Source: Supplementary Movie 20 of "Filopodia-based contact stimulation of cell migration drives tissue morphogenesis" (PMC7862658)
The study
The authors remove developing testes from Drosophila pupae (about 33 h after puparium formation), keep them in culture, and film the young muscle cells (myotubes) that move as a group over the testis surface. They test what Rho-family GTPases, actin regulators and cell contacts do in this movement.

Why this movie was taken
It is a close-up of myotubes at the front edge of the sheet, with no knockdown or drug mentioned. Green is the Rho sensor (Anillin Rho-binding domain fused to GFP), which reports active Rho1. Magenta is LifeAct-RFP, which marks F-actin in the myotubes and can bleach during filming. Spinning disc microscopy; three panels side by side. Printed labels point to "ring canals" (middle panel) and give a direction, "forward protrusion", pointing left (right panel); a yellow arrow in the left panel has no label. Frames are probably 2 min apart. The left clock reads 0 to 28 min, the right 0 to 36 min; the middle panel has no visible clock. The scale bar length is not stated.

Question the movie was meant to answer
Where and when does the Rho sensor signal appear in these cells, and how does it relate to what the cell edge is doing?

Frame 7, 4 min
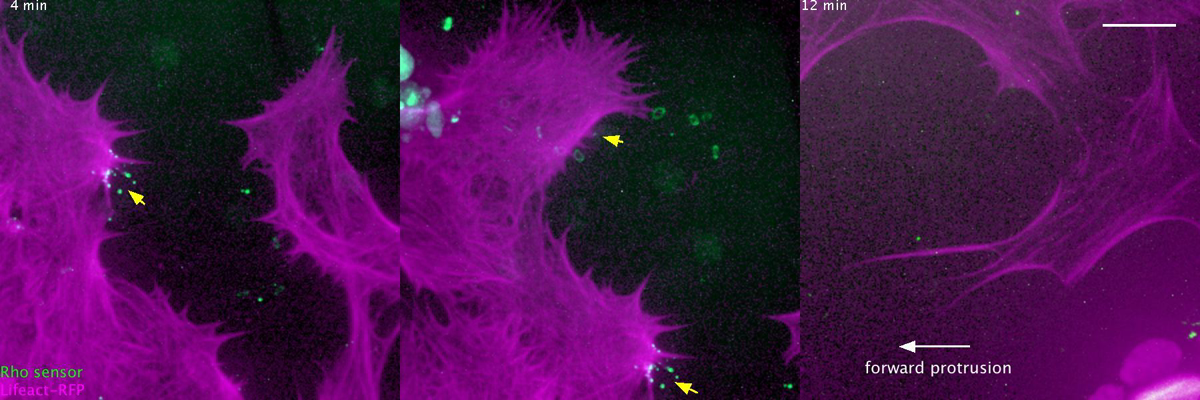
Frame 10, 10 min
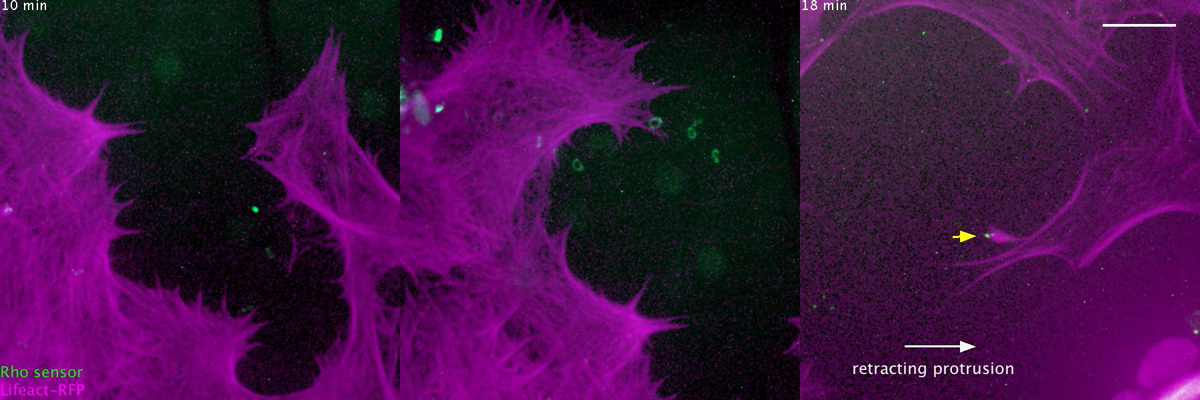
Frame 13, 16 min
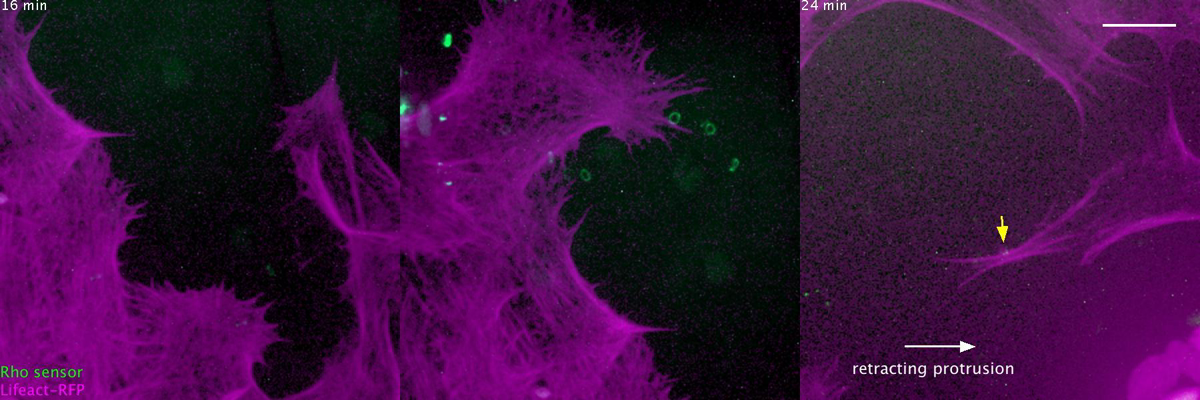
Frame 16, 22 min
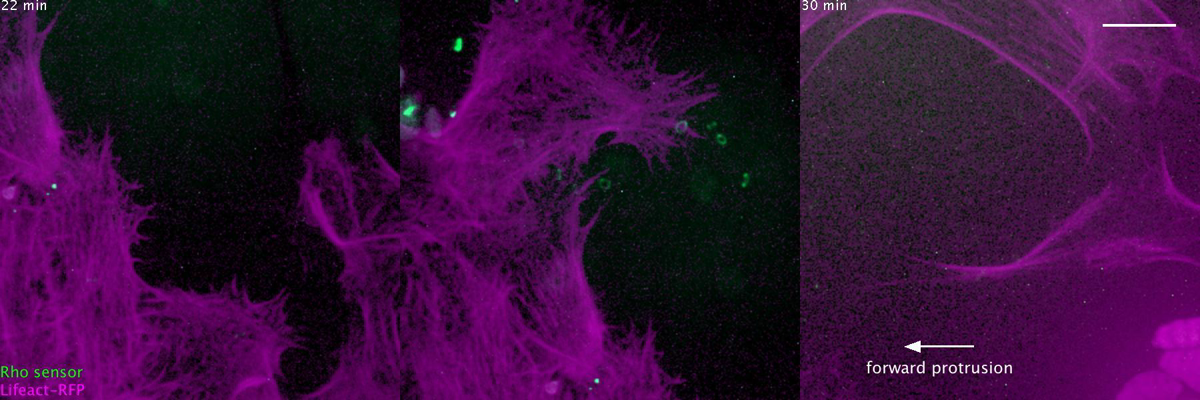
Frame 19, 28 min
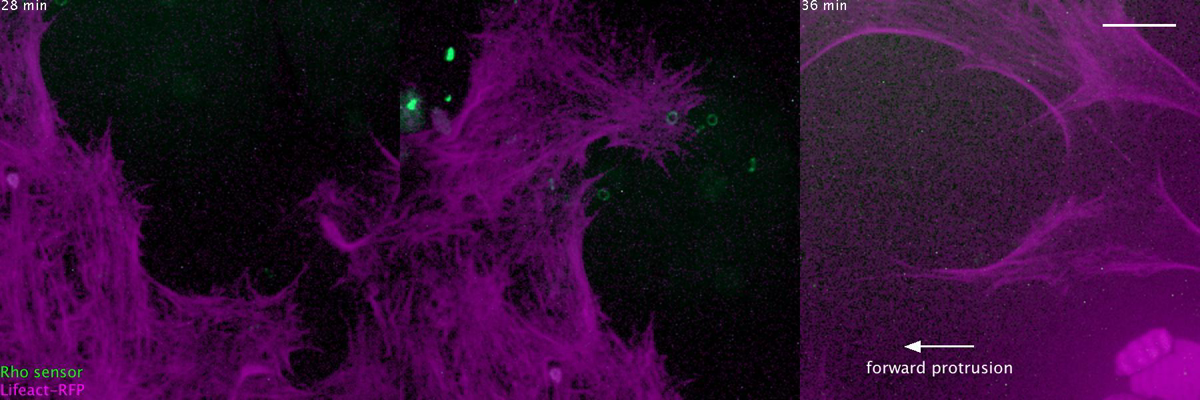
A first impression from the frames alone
The actin cable shortens around a nearly fixed vertex with no Rho clusters on it. Seen: from 12 to 28 min the bend of the cable stays almost in place while its free arm becomes much shorter, stays fairly straight and looks thicker. The lobe above shrinks toward it. No lasting sensor puncta lie on the cable, although ring canals remain visible in the sensor channel. Inference: the vertex may be an anchored node, such as a substrate adhesion or cell-cell junction, toward which a contractile bundle reels in the cell. The absence of clusters separates bundle shortening from the punctate Rho1 seen in thin processes, though Rho1 may be diffuse or may have acted earlier.

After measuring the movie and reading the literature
Thick actin cable shortens late, toward a bend
In the one cell where this is seen, a thick actin cable halves in visible length over the last 8 minutes beside a bend that hardly moves as the cell pulls back, and a single one-frame Rho spot near the cable's outer end, just before shortening, means "no Rho clusters" holds only for the cable's shaft and bend.

The tests that would settle the mechanism (myosin or junction label, laser cut, Rok inhibitor) cannot be run on these files, and one that could be run, conservation of cable material, came out against pure contraction. Everything below concerns one cable in one cell.

The cell at the right of the left panel begins as a broad lobe and gives up its outer territory. Its thick actin edge cable swings inward and by 14 min has become a V whose bend lies where the free edge of the cell below meets the cable. The first reader's picture is real, but its timing and its Rho statement need correction.

The free arm stays about 80 px long from 14 to 20 min, then falls to 40 px by 28 min; a straight-line measurement agrees, while a stricter threshold gives a smaller drop of about a third. The lobe collapses earlier, its top falling from y = 43 to 107 before the arm shortens. The bend moves only about 7-10 px relative to ring canals but sharpens from 15 to 56 degrees, so the node forms during the event. Thickening is weak: 20-40% near the bend in one measure, little in another, none at the outer third. Actin signal per length rises 15-41%, not the 88% that full compaction needs. The outer part of the arm stays about as sharp as its middle, so tilt is unlikely, though not excluded.

No Rho puncta persist on the shaft or bend. Yet at 20 min, the last frame before shortening, a clear punctum lies 7-9 px from the arm's free end and is gone 2 min later. Uniform chance gives 2-10%, an underestimate because the test was post hoc and puncta favour edges. Earlier puncta occur on the lobe and, at 0-2 min, along this cell's edges. That is in line with the authors' rule that Rho appears at cable-bearing edges which then retract. The fading sensor and 2 min sampling make absence weak evidence.

Best account: the cable contracts and loses its outer end as the lobe collapses toward a cell-cell contact. Passive collapse is a close rival. The contact is inferred from geometry; few adhesions along cable edges do not rule one out at an end.

Fig. 7a shows this cell only to 6 min. Cable constriction and Rho pulses with retraction are the paper's own ideas; anchored contractile cables are known. None of five other movies gave a recognised repeat, and none shows Rho. Only the time course of one arm is new.

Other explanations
(1) Passive collapse or recoil after lobe detachment, with the cable disassembling from its free end (about 35%). FOR: lobe recedes for several frames first; signal per length rises less than conservation requires; weak, proximal-only thickening. AGAINST: the arm stays fairly straight.
(2) Tilt or loss of focus (about 10%). FOR: lobe fades, curved testis surface, projection depth unknown, slight late drop in distal sharpness. AGAINST: distal sharpness similar to the middle of the arm, distal/proximal brightness ratio about stable; arm peak falls like the panel's 99th percentile (143 to 123 and 140 to 123, f15-19). Loss of an already invisible outer segment from the plane is not excluded.
(3) Threshold, seed or bleaching artefact (about 5%). AGAINST: the threshold is relative and 0.5 and 0.65 agree; FOR: the 0.8 threshold gives a smaller drop, and several tips are bounded by my seeds.
On Rho: (a) brief pulses missed by 2 min sampling, supported by one-frame puncta at f12 and f15; (b) sensor too bleached for weak clusters, supported by fading ring canals; (c) Rho truly absent from the shaft; (d) the f15 punctum is chance or debris: P 0.02-0.10 under uniform placement, an underestimate; bright off-cell spots exist in f6-11.

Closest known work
Nearest: PMC7862658 (source, opened): same cells, cables, Rho pulses with retraction, proposed cable constriction; what is left as new is only the time course of this one arm and its bend. Next: PMC4309897 (opened, keyword passages): contractile supracellular cables at gaps, including in its introduction discontinuous cables joined to the substrate by focal adhesions; cultured epithelium, no Rho pulses in what I read. PMC4766498 (opened, keyword passages): Rho biosensors during fibroblast edge retraction with condensing radial stress fibres; not an edge cable. PMC5769643 (opened, keyword passages): myosin II needed for testis myotube migration; nothing seen on single cables. PMC4714978 and PMC7810754: abstracts only.

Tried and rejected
Arm length at f10-11: no free end yet. Mass conservation as proof of contraction: failed (15-41% against 88%), display gamma unknown. Thickening as proof: weak after realignment, absent distally. Tilt: tested by distal sharpness, no clear defocus, slight late drop. Punctum by chance: P 0.02-0.10 with uniform placement, post hoc, optimistic; the f6-19 count includes spots elsewhere in the panel. Diffuse Rho on the cable: no excess, but no diffuse positive control. Vertex drift: corrected with two ring canals, faint in some frames. Repeats in S2, S3, S8, S9, S21: none recognised, not tracked. Fixed bright pixels, e.g. (255,148) and (303,70), excluded.

